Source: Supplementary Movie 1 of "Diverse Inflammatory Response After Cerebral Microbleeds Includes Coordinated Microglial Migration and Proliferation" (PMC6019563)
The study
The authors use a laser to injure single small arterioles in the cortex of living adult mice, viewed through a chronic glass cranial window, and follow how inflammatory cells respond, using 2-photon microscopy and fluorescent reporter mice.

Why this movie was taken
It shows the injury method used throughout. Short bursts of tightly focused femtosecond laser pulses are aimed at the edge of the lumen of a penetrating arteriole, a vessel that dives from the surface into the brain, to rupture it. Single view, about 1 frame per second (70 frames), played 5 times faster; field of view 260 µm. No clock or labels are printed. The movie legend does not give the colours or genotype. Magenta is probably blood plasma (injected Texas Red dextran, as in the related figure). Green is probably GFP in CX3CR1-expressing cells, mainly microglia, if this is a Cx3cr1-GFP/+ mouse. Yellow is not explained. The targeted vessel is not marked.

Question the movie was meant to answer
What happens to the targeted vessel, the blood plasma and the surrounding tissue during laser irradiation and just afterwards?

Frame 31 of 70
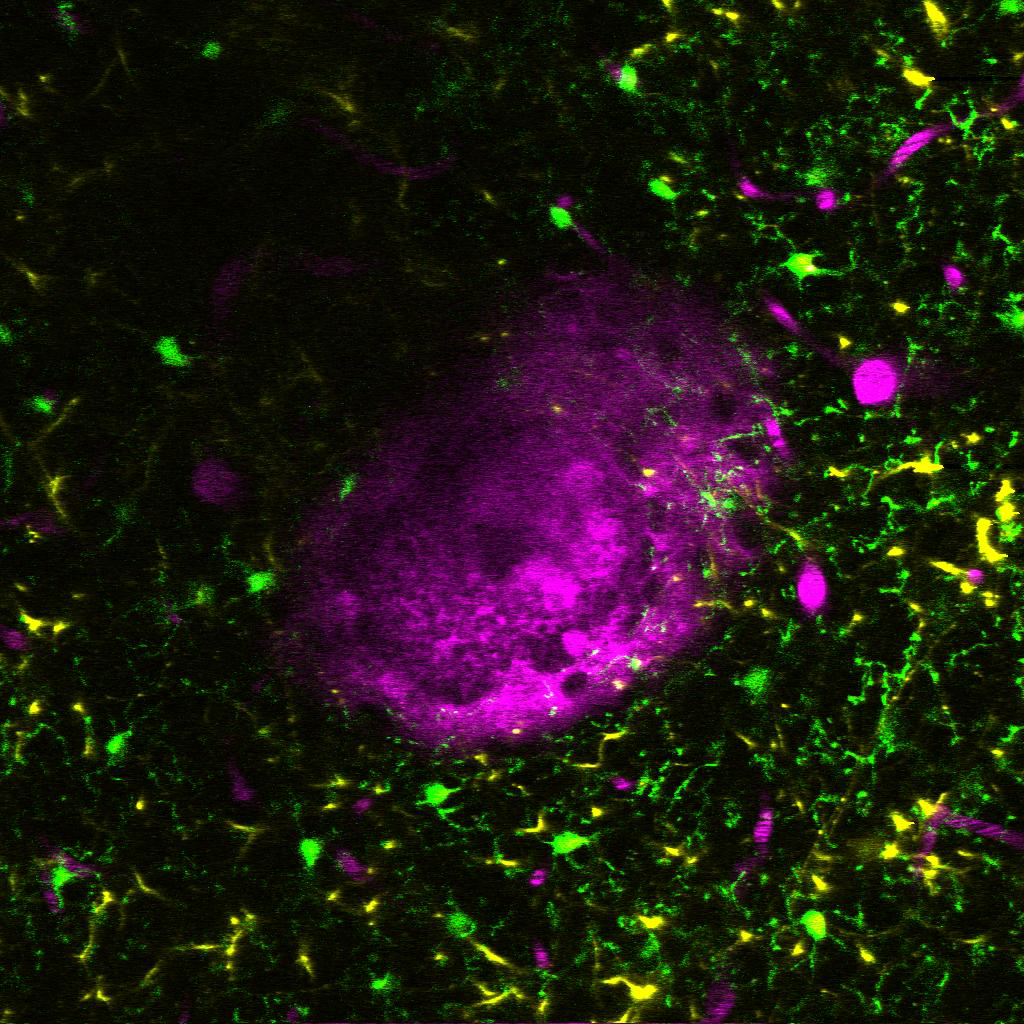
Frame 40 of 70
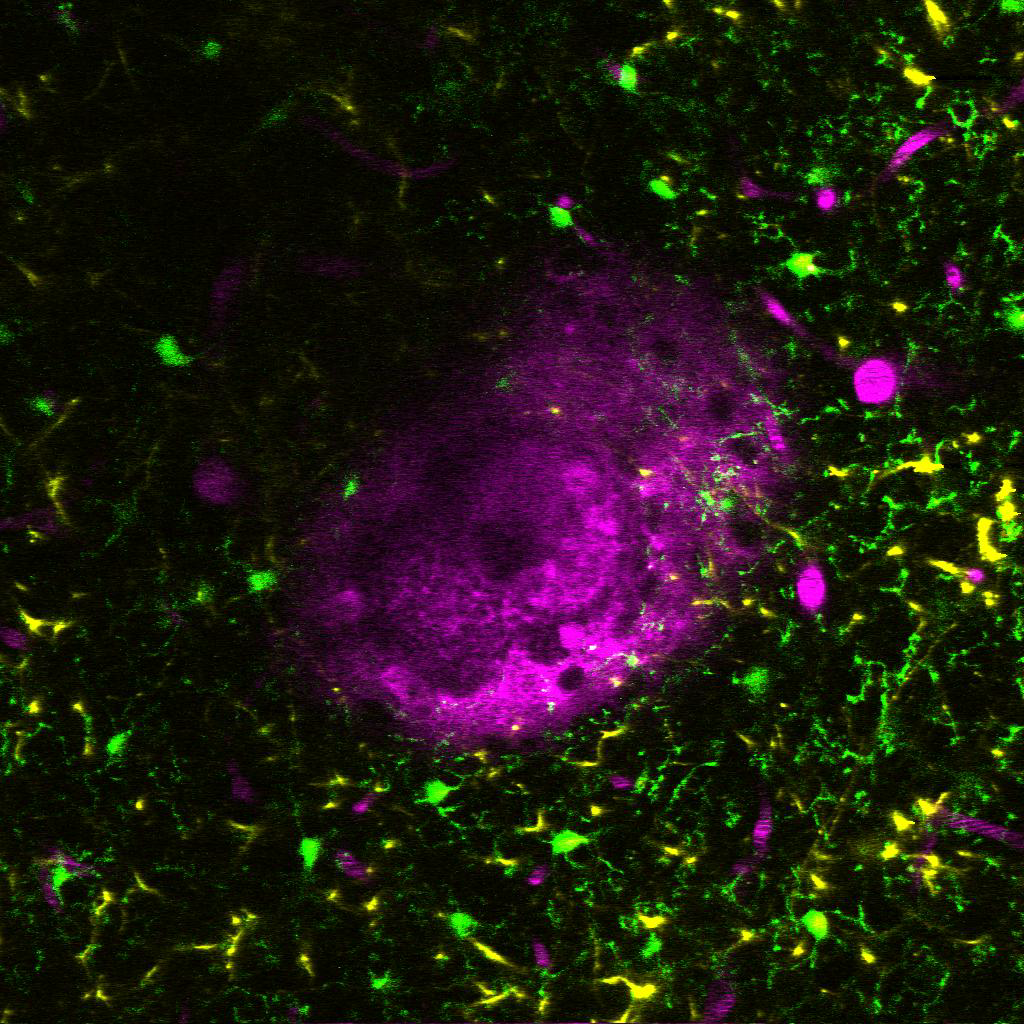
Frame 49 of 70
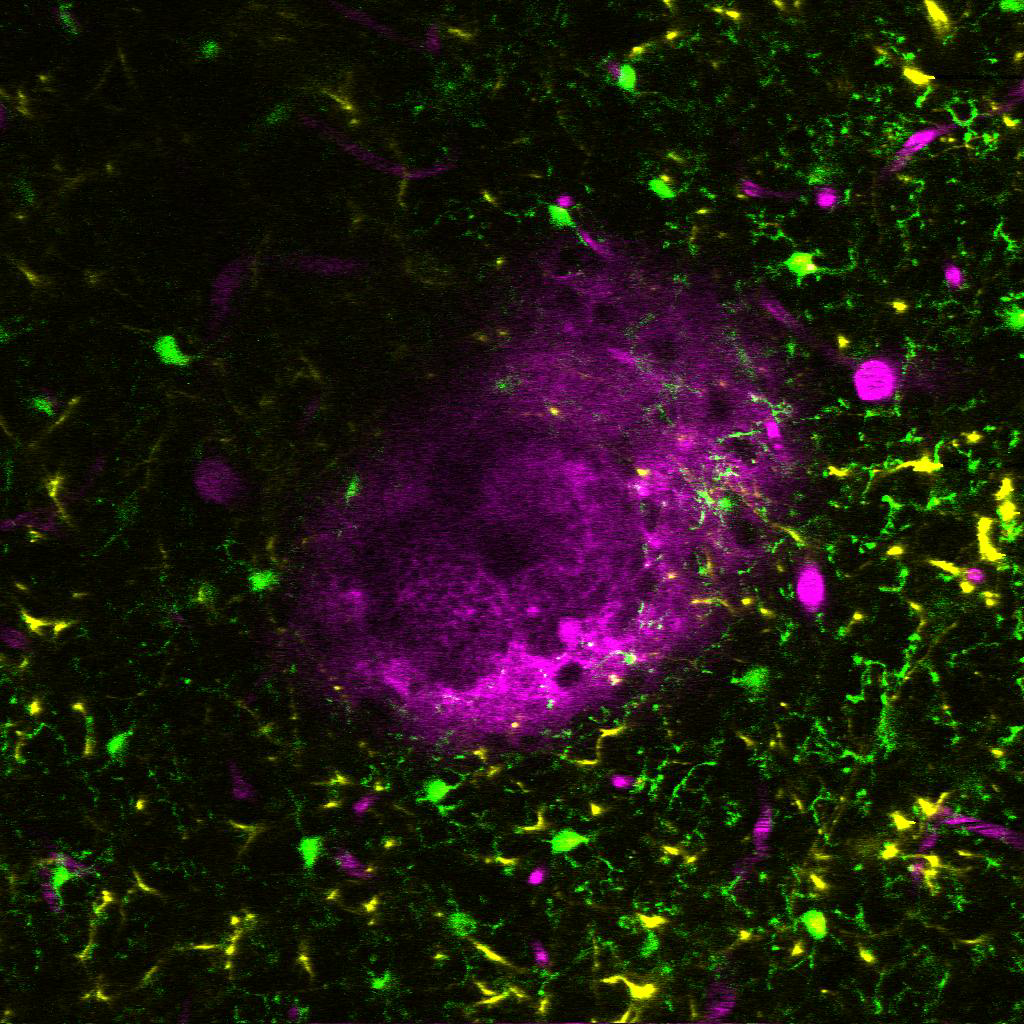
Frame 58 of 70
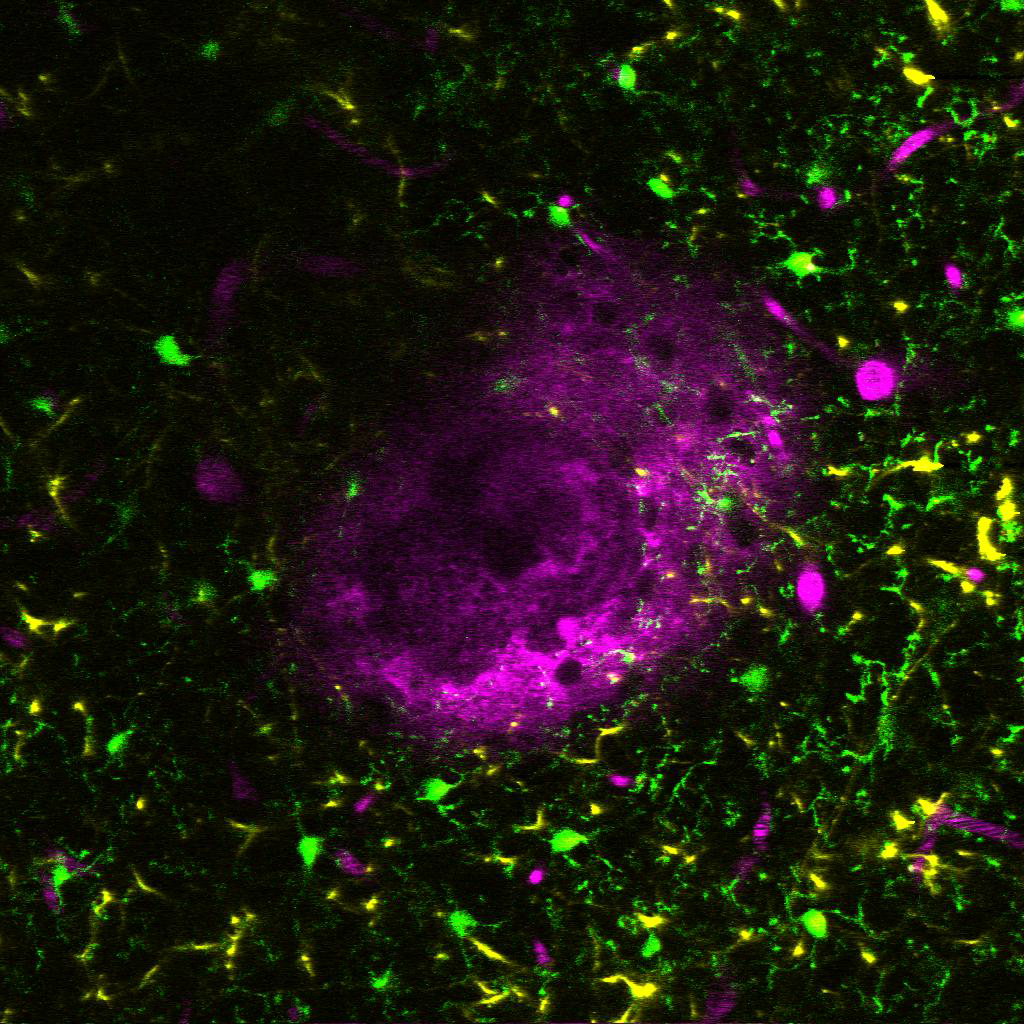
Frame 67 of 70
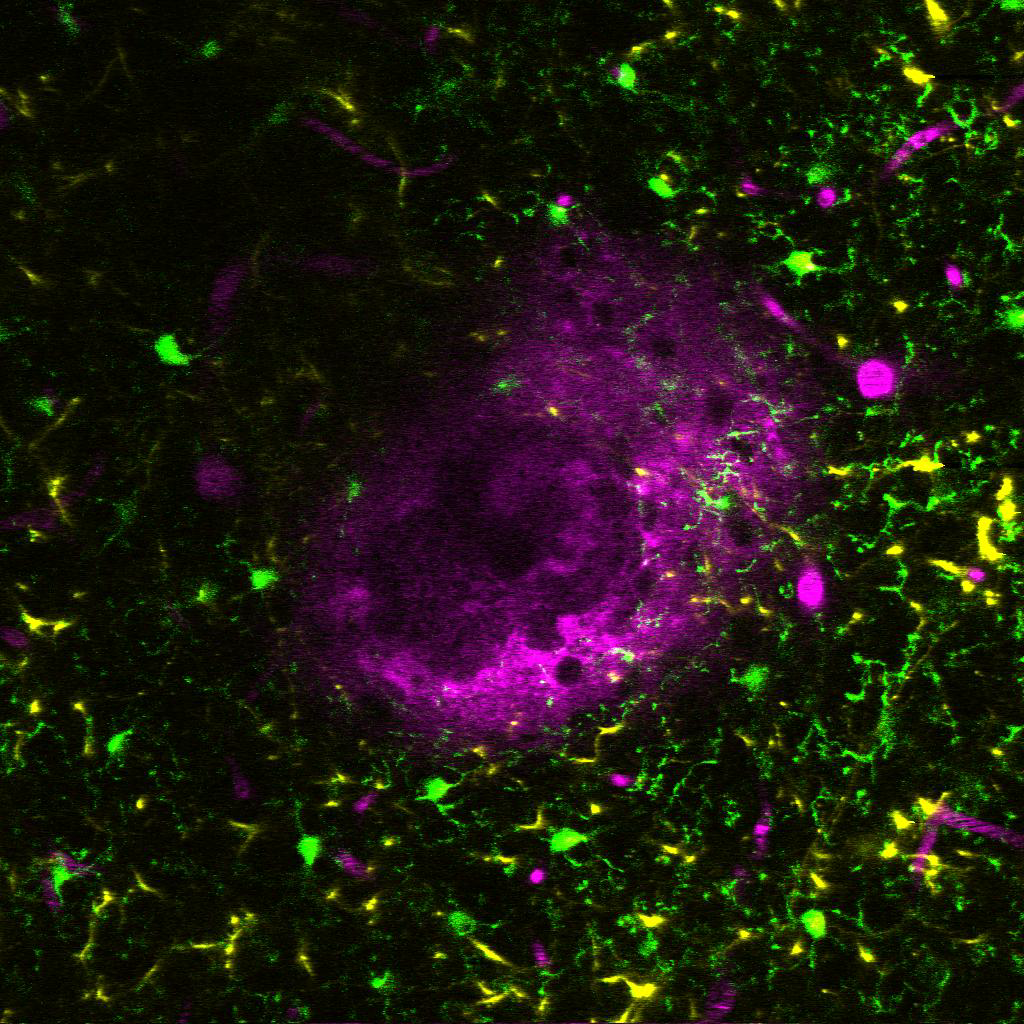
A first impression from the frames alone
The blood cavity contracts while its plasma halo keeps expanding. Seen: after outward growth to about frame 22-24, the lower rim of speckled tissue and its dark cell-sized body move inward from about frame 25. Plasma on the infiltrated sides still advances or brightens beyond its earlier border. The notes put the cavity's area loss at about a quarter. Inference: once inflow drops, stretched tissue may recoil and press plasma through the porous cavity wall while red cells stay behind, so the hematoma is drained like a filter. Clot contraction is usually described as slower (established knowledge), so elastic recoil with drainage is the simpler first guess. A drifting focal plane through a tapered cavity is not excluded.

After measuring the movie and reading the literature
Brain tissue springs back while leaked plasma spreads
In one movie of one laser-made brain bleed, tissue pushed outward by the blood reversed after about 17 frames and crept back by roughly 1 to 6 micrometres, while leaked plasma went on spreading mainly toward one side.

What could not be tested comes first: this is one plane of one bleed, with no replicate, no volume, no labelled red cells and no drug control. The proposed cause, a shrinking cavity pressing plasma through its wall, failed the tests that the plane allows.

The movement itself is solid. After rupture at frame 7 tissue moves outward until about frame 23-24, then the wall turns back. By frame 69, 137 of 140 rim patches had moved inward, in all 10 sectors with enough patches; 7 of 7 reliably matched rim landmarks returned 1.3-5.9 µm. The same tracker reads 0.00 ± 0.02 µm before injury. Far processes stay sharp, so rigid focus drift is unlikely, though local depth movement is open. The contour tied to tracked tissue shrinks 9%, not a quarter; only the shadow-prone GFP void gives 22%.

Plasma also continues to spread, but mostly in 5 of 12 sectors, toward the right and top. It is a dilute front: area above a high brightness threshold does not grow.

The link is weak. Recoil is present in every measurable direction while the halo is one-sided; their correlation is 0.16. The front shows no change of pace at the reversal. The ring gains about 7% of the dye signal that the cavity mask loses, and the plane loses 23%; shading, bleaching and flow in depth make this inconclusive. Tissue expands in plane outside the plasma too: 379 of 410 plasma-free patches against 186 of 207 plasma-rich ones, with no correlation. Slightly greater strain on the halo side is the only measurement leaning toward drainage. I therefore withdraw my earlier argument that shell expansion favours fluid transfer.

The simplest account is elastic recoil as inflow falls: inward motion fades nearly as the inverse square of distance. Continued leakage through a porous clot, or diffusion, is enough for the halo.

The source paper does not report the reversal; Figure 1A shows only growth. Its time labels disagree with the movie caption, perhaps fivefold, so times are given in frames. The nearest study, PMC3197572, already reports that the core stops early while plasma spreads, and models the tissue as poroelastic with red cells excluded. It describes relaxation only from one day. What remains new is an early partial recoil, in one case.

Verdict: observation confirmed; elastic recoil likely but inferred; drainage into the halo unsupported. A fast volume series with labelled red cells would decide.

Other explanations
1. Plasma still leaking through a porous clot feeds the halo independently of recoil, as the 2011 paper proposes. Fits the smooth front; about 45% as main halo source. It does not explain recoil and was not tested.
2. Diffusion from already soaked tissue. Dextran diffusion of 5-10 µm²/s (established knowledge) could give tens of µm in 45 s, but only about 10-20 µm if the interval is 0.2 s. Against: almost no advance below and left beside a bright lower rim, unless compressed tissue blocks it. About 30%.
3. Clot contraction pulling the wall. Dark concentric bands appear in the cavity, but clot retraction usually takes minutes (established knowledge) and reversal starts about 17 frames after rupture. About 10% for the recoil.
4. Focal drift or depth motion. A rigid drift is disfavoured by stable far sharpness and identified landmarks. Local movement in depth is untested; it could mimic the in-plane expansion and the far dilation. About 15% as a material contributor to the apparent recoil.
5. Escape of blood or plasma in depth or to the surface. Figure 1B shows bright magenta at the surface at 4 min, and in-plane dye falls 23%, also explicable by bleaching or red-cell shading. About 30% as a contributor to cavity deflation.

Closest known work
NEAREST: PMC3197572 (opened), same lab and injury, 14 bleeds filmed at 3.34 frames/s. Same: red-cell core stops early (78 µm by 3 s) while plasma spreads on (half-times 0.66 and 17 s); tissue displacement mapped and fitted with a poroelastic model that excludes red cells; leak through a porous clot proposed. Differs: core reported as not growing on average between 30 and 90 s and 100 µm at 0.5 h; displacement is outward at steady state; dendrites relax back only from one day. LEFT AS NEW: reversal of the tissue wall within tens of frames, tracked in one bleed. The core ending larger at 0.5 h speaks against a lasting general shrinkage.
PMC6319729 (opened): core and plasma reach final size by about 1 min; no recoil in the passages read.
PMC3665593 (opened): blood pushes radially out, wall clots in seconds; no recoil in the passages read.
PMC5454344 (abstract opening only): steady-state theory of radial injection into poroelastic cylinders.
Clinical perihematomal edema papers: search listings only.

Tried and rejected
My first draft took the expansion of the shell between inner and outer contours (+2.5%) as evidence of fluid drained into soaked tissue. Withdrawn: similar expansion exists in plasma-free tissue, with no correlation to plasma, and the far dilation does not fade with distance. Also failed: sector match of recoil to halo (r = 0.16), dye balance (7%), acceleration of the front at reversal. Not supported: rigid focus drift, simple stage shift (fitted at 0.4 µm; rim recoil persists after removing it). Unreliable: outlining the cavity by plasma brightness or GFP void. Not possible: numerical matching of Figure 1A to frames, since the figure file is not available to the script.

